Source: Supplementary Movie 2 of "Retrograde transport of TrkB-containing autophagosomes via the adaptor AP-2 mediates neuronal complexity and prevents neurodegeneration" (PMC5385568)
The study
The authors use live imaging, biochemistry and conditional knockout mice to ask what the adaptor complex AP-2, best known for its role in clathrin-mediated endocytosis, does in living neurons.

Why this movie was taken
It is part of the basic description of AP-2 in living control neurons, before any knockout. Primary mouse cortico-hippocampal neurons in culture express AP-2μ, a subunit of AP-2, tagged with the red fluorescent protein mRFP at an internal site that keeps it functional. There is a single greyscale panel; brightness reports AP-2μ-mRFP, which marks the plasma membrane and puncta. A companion movie shows axons; this one is meant to show dendrites (the caption reads "in axons in dendrites", apparently a slip). Neurons were imaged live at 37 °C on a widefield microscope with a 40× oil objective, at about 12–16 days in vitro. The file has 60 frames; frame interval and scale are not given for this movie, and no clock or scale bar is printed. The direction of the cell body is not marked.

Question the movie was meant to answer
How do AP-2μ-mRFP puncta behave over time in dendrites, and do they move along them?

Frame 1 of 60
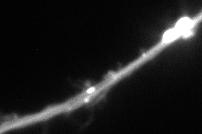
This is a stretch of dendrite from a cultured neuron, whose AP-2 carries a fluorescent μ subunit. AP-2 is a four-subunit adaptor: it cycles between cytosol and plasma membrane, where it binds PI(4,5)P2, cargo receptors and clathrin to start coated pits. In most cells, AP-2 leaves the vesicle soon after it pinches off, so an AP-2 punctum classically marks a pit that appears and fades in place. A punctum travelling steadily along the shaft would instead suggest that AP-2 rides a carrier pulled by motors on microtubules, which in dendrites run in both orientations (PMC5746200). The movie tests which of these behaviours occurs.

At the start, AP-2μ fills the shaft with an even signal, probably membrane-bound and cytosolic pools that widefield cannot separate. Short, dim protrusions along the shaft, probably spines or filopodia, also contain it. AP-2μ is concentrated in two compact puncta lying close together mid-shaft and a fainter one at the dendrite's edge. The brighter of the pair is saturated at its core, so modest gains or losses of AP-2 there would not show. Farther along sits a much larger lobed accumulation, also saturated, so its true size and contents are hidden. It could be clustered endosomes, lysosomes or autophagosomes, an aggregate of overexpressed protein, or a varicosity. One frame cannot show which puncta are mobile.

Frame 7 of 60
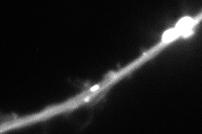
AP-2μ travels along this dendrite at two very different paces. A faint, small spot runs up the shaft from well behind the mid-shaft pair, advancing in every frame toward the dimmer punctum and covering about five times the bright punctum's length in five frames. So fast and directed a path fits a vesicle or endosome drawn along microtubules by motors, and not a fixed coated pit or diffusion. On the way it passes another faint spot that had stayed in place at the shaft's edge.

Meanwhile the brighter of the mid-shaft pair creeps in small steps toward the large accumulation, covering about half its own length, and remains compact and elongated along the shaft. The dimmer punctum and the nearby protrusions hold their positions, so this is not the whole dendrite drifting. The creep could be an AP-2-bearing organelle under intermittent motor pull, but so short a path could also be a tethered organelle or a membrane patch sliding. Whether either movement is toward or away from the cell body cannot be told.

The dimmer punctum persists at similar brightness, which would fit an anchored organelle or a stable endocytic site. The large accumulation stays in place; saturation hides any exchange with it.

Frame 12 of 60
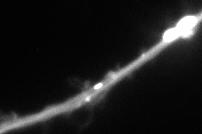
The small, fast AP-2μ carrier slows as it reaches the dimmer punctum. It gains ground in smaller and smaller steps until it lies just behind that punctum, where faint AP-2μ patches appear on both sides of it by the end. The carrier may have been held at the dimmer structure, passed alongside it or divided; overlap with the brighter signal hides which. A motor-driven vesicle stopping at an established organelle or a crowded patch of shaft would look like this.

The brighter punctum keeps advancing in a stop-and-go fashion. It pauses, steps toward the large accumulation, stalls with a slight slip back, then steps again, gaining roughly half its own length while its neighbour barely shifts. It stays compact and saturated, which weakens the idea of a coated pit and favours a persistent organelle carrying AP-2. Motors that detach, oppose one another or meet obstacles could cause such halting progress, though motors and microtubules are not visible here and a tethered organelle remains possible.

The large accumulation is less static than it looked earlier: its far lobe lengthens slightly along the shaft. AP-2-rich bodies inside are probably shifting relative to one another, but saturation prevents telling that from added material or focus change.

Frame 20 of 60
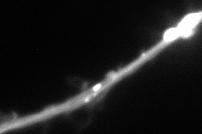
The bright AP-2μ punctum reverses. It takes one more step toward the large accumulation, then slides back over the next four frames by about three-quarters of its own length and holds there. Its dimmer neighbour slips back only a small fraction as far and the edge punctum stays put, so most of this retreat belongs to the punctum and not to flexing of the dendrite. Movement in both directions by one compact, persistent body fits an organelle pulled by opposing motors, or one recoiling on an elastic tether.

A second, faint AP-2μ spot also changes direction. It sits just behind the dimmer punctum, slips farther back, then turns and runs forward, overlapping the dimmer punctum and emerging ahead of it as a faint streak and then a small separate spot close to the bright one. Because it approached from behind, it is more likely a small carrier passing the dimmer structure than a tubule or fragment budding from it. It may be the carrier that stalled there earlier. Another faint spot runs briefly beyond the rounded protrusion toward the edge punctum, then is lost against the shaft.

The large accumulation continues to stretch, its far lobe reaching the edge of the field while its near lobe becomes rounder and more distinct. This supports several AP-2-rich bodies moving relative to one another, though saturation still hides their boundaries.

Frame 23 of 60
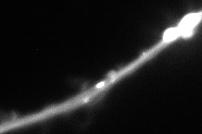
A small AP-2μ carrier is now travelling along the dendrite, faster than the bright punctum. The faint spot that had come up past the dimmer punctum passes alongside the bright one, emerges ahead of it and ends near the base of the rounded protrusion, covering more than twice the bright punctum's length in three frames. This argues against a newly forming pit and fits a small vesicle or endosome moved by motors on microtubules. The spot is hard to separate from the bright punctum while they overlap, so its identity from frame to frame is probable, not certain. The two bodies pass each other without visibly fusing, which suggests separate tracks or separate motors.

The bright punctum also resumes its advance, mostly in one step of roughly a third of its length between much smaller ones. Its dimmer neighbour slips slightly the other way, so shared flexing cannot explain this step. The edge punctum fades in place as the fine processes beside the shaft blur, so defocus is a likelier cause than AP-2 loss. The large accumulation barely changes.

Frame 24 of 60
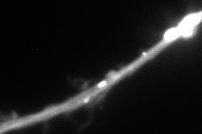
The edge punctum of AP-2μ is sharp and bright again in its old position, as thin processes beside the shaft, probably filopodia or fine neurites, also come into view. So many structures sharpening within one frame points to a focus change rather than biology. The edge punctum's return fits a stable endocytic site or anchored organelle.

The bright punctum takes another small step toward the large accumulation, about a fifth of its length. The edge punctum, protrusion and dimmer neighbour barely move, so this step is probably real, continuing the slow advance. The faint carrier also moves on: it now lies just past the protrusion's base, most of a bright-punctum length farther along than one frame before, though it is dim against the signal there. Its pace matches its run so far, which supports one motor-driven carrier. The large accumulation keeps its lobes, and its outline tightens with the better focus.

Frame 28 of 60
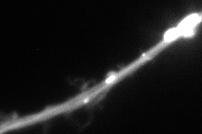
A small AP-2μ carrier is almost certainly running along this dendrite. The faint spot leaves the base of the rounded protrusion and reappears farther along the shaft in each successive frame. It draws level with the edge punctum on the opposite side of the shaft and slows there, where it is harder to separate from the shaft. It covers about four times the bright punctum's length in four frames. Such a directed run fits motor-driven transport of a vesicle or endosome, and not diffusion or a fixed coated pit.

The bright punctum also speeds up, with small steps followed by a jump of more than half its length that brings it against the protrusion's base. It looks larger there, probably through overlap with the protrusion. Its dimmer neighbour and the edge punctum hold still, so mobile and anchored AP-2 structures coexist in the same dendrite.

The large accumulation's far end rounds up and shortens, again suggesting internal rearrangement.

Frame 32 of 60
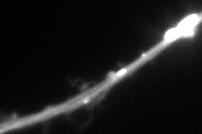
The bright AP-2μ punctum has switched from halting steps to a sustained run along the dendrite. It advances in every frame, without a pause or slip back, and is slightly faster in the last two, covering about one and a half times its own length. The dimmer neighbour, protrusion and edge punctum hold position, so the punctum is moving through the shaft. This argues against a fixed coated pit, requires any tether to be long or slack, and favours an AP-2-bearing organelle, perhaps an endosome or autophagosome, drawn along microtubules by motors that now engage steadily.

The organelle passes the protrusion's base without visibly entering it or leaving a punctum behind. It emerges compact, bright and elongated along the shaft, so its earlier enlargement was mainly overlap with the protrusion, not fusion or growth.

The faint carrier lingers briefly opposite the edge punctum, then moves on in steps to the border of the large accumulation, where it is lost in the glare. A second faint spot ahead of it reaches the same border sooner. Small carriers may therefore enter, pass through or dock at the accumulation, although saturation hides what happens to them. The accumulation itself changes little.

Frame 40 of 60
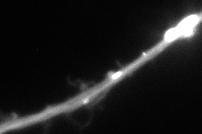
The bright AP-2μ organelle turns back and then shuttles, so its movement is bidirectional. It retreats by about three-quarters of its length over the first two frames and hesitates beside the rounded protrusion's base. It then jumps forward in one frame, slightly past where it started, but falls back to the base within two to three frames and stays there. Its dimmer neighbour and the edge punctum barely shift, so dendrite flexing cannot account for these excursions.

Motors of opposite direction, or switching between the oppositely oriented microtubules known in dendrites (PMC5746200), could produce such to-and-fro motion. Repeated return to the same site also fits an elastic tether. The organelle keeps its saturated core and elongated form through every reversal, supporting one persistent AP-2-rich structure and not pits forming at successive sites.

A faint AP-2μ spot emerges from the border of the large accumulation, steps back toward the edge punctum and then parks at the shaft's edge between the two. It could be a small carrier leaving the accumulation, which would make exchange with it two-way, or one merely passing it. The accumulation itself changes little.

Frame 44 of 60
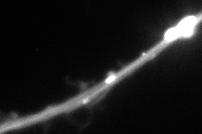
The bright AP-2μ organelle has begun a sustained run backward, away from the large accumulation. It retreats in every frame, with a shorter last step, covering about four-fifths of its own length. Its dimmer neighbour and the edge punctum hold position, so the organelle is moving within the dendrite. This takes it back past the base of the rounded protrusion where it had settled, which weakens the idea of a tether returning it to that spot; a tether anchored farther back remains possible. The steady reversal fits opposing motors, or a switch between oppositely oriented microtubules, acting on one long-lived AP-2-bearing organelle that stays compact and bright.

The faint AP-2μ spot parked between the edge punctum and the accumulation also becomes mobile. It edges toward the accumulation, then in a single frame jumps back by more than the bright organelle's length and stops as a slight bulge on the opposite side of the shaft from the edge punctum. This is most simply a small carrier reversing, though across so large a jump one spot leaving and another coming into focus cannot be excluded. The large accumulation's far lobe gradually rounds and shortens, consistent with its earlier rearrangements.

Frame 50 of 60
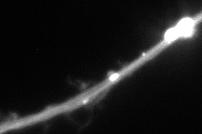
The bright AP-2μ organelle has reversed again. Its backward run ends in a pause of a couple of frames, and it then creeps toward the large accumulation in small steps, the last being the largest, for a net gain of nearly half its own length. The rounded protrusion and edge punctum hold position and the dimmer neighbour slips slightly the other way, so this is movement within the dendrite. Another change of direction with its form and saturated core unchanged fits one long-lived AP-2-bearing organelle whose opposing motors take turns, or which switches between microtubules of opposite orientation. However, its recent excursions have stayed near the protrusion's base, so a loose or elastic tether is still possible.

The faint spot opposite the edge punctum turns as well. It leaves its bulge and moves forward in successive frames, hesitates near the large accumulation and reaches its border by the end. This looks like the same small carrier going back the way it came, so its disappearance from the edge punctum is better explained by transport than by loss of focus, even though fine processes blur briefly during the run.

The large accumulation's far lobe shortens and rounds up, mostly in the last three frames, uncovering more shaft beyond it. AP-2-rich bodies inside are probably packing closer together, but saturation hides whether any material was gained or lost.

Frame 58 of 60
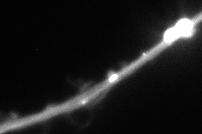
The bright AP-2μ organelle has lost its direction and now jitters around the rounded protrusion's base, with almost no net progress. It first creeps forward by about a third of its length. It then slips back over two frames by more than half its length, recovers part of that and takes small steps either way before nearly stalling. The edge punctum stays put during the backward steps and the dimmer neighbour barely moves, so the slip belongs to the organelle; its small net displacement over the interval is no larger than the neighbour's slow backward slip. Small steps in both directions around one site fit either opposing motors in near balance or an elastic tether, and they strengthen the tether reading over free long-range transport.

The organelle keeps its elongated form and saturated core, again unlike a coated pit that fades in place. The dimmer neighbour and edge punctum also persist, supporting long-lived, mostly anchored AP-2 structures alongside the mobile ones. No small carrier is evident in this interval. The large accumulation's far lobe draws in slightly, continuing its compaction.

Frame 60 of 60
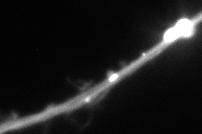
The dimmer AP-2μ punctum, until now the nearly motionless neighbour, moves forward. It advances toward the bright organelle in two similar steps, covering nearly half of the bright organelle's length in two frames. The bright organelle barely shifts, and the protrusion and edge punctum stay put or slip slightly the other way, so flexing of the dendrite cannot explain this. The steps undo its slow backward slip and return it to about where it was at the start of the movie. That fits recoil of a tethered structure at least as well as a long-lived AP-2-bearing organelle picked up by motors after a pause. It stays compact and about as bright, so a pit forming anew is unlikely. The large accumulation keeps its shape.

Overall, this dendrite holds three kinds of AP-2μ structure: nearly fixed puncta, a bright organelle that moves slowly and intermittently in both directions, and faint small carriers that made faster runs along the shaft, mostly toward the large accumulation. Motors, microtubules and the identity of these structures remain inferred, and speeds cannot be given without a timescale.

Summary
AP-2 is an adaptor that links cargo and clathrin to the plasma membrane. In this dendrite AP-2μ fills the shaft evenly and also concentrates in compact, long-lived puncta. The brightest one creeps in stop-and-go steps to frame 13, slides back by 17, holds to 21, then advances to the base of a rounded protrusion by 28 and past it by 32. It then retreats, jumps forward and returns (33–40), runs backward (41–44), creeps forward (47–52), slips back (53–54) and finally jitters near the base. Its net advance is about three of its own lengths. Fainter, smaller spots move faster. One runs up to the dimmer punctum in frames 2–10. One starts behind that punctum around 15, passes it and the bright one, and reaches the large accumulation by 32. Another steps out from the accumulation at 36–37, moves farther back by 45 and returns by 50. The edge punctum stays fixed. The dimmer punctum slips slowly back and recovers its starting place at 59–60. Motors on microtubules probably drive the larger movements. The large saturated accumulation stretches by frame 20 and later compacts.

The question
The movie answers yes for some puncta. The bright punctum moves in both directions while its neighbour and the edge punctum hold position (frames 1–17, 22–44), and at least three faint spots make directed runs along the shaft (2–10, 15–32, 36–50). The bright punctum keeps its shape and its saturated core, unlike a coated pit that fades in place, although saturation would hide moderate AP-2 loss. Other puncta stay almost fixed, so mobility is not general. The companion axon movie likewise shows puncta running steadily across the field past one that only wavers. The faint carriers stand out clearly from background, but each one's identity is less certain where it overlaps a brighter body. Speed, direction relative to the cell body, motor use and organelle identity stay unknown, and one dendrite cannot show how common this is.

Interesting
First, the bright organelle lingers and reverses around the protrusion's base from frame 28 onward. In other dendrites, lysosomes often stall at actin patches, many of them at the bases of spines, held by an actin barrier and by myosin Va (PMC6669925). The protrusion, if a spine, might hold an AP-2 organelle the same way; a tether elsewhere or chance would look similar. Confidence is low. Tracking many organelles with spine, actin and microtubule markers, then depolymerising each filament system, would test this.

Second, the faint fast spots and the bright slow organelle may be different things, perhaps small endocytic vesicles or endosomes and a larger amphisome. In axons, AP-2 links LC3 on amphisomes to dynein through dynactin (PMC11101406); whether this operates in dendrites is not shown here. Confidence is high that the faint spots move, low for identity. Imaging AP-2μ with LC3 and endosome markers in dendrites would separate them.

Third, the large accumulation's far lobe lengthens by frame 20 and is shorter and rounder by 60, and small carriers reach and apparently leave its border. It may be a cluster of endosomes, lysosomes or autophagosomes that exchanges material with the shaft. The change in outline is fairly certain, but the exchange is not. Unsaturated imaging with organelle markers, plus photobleaching, could separate such a cluster from an overexpression aggregate.

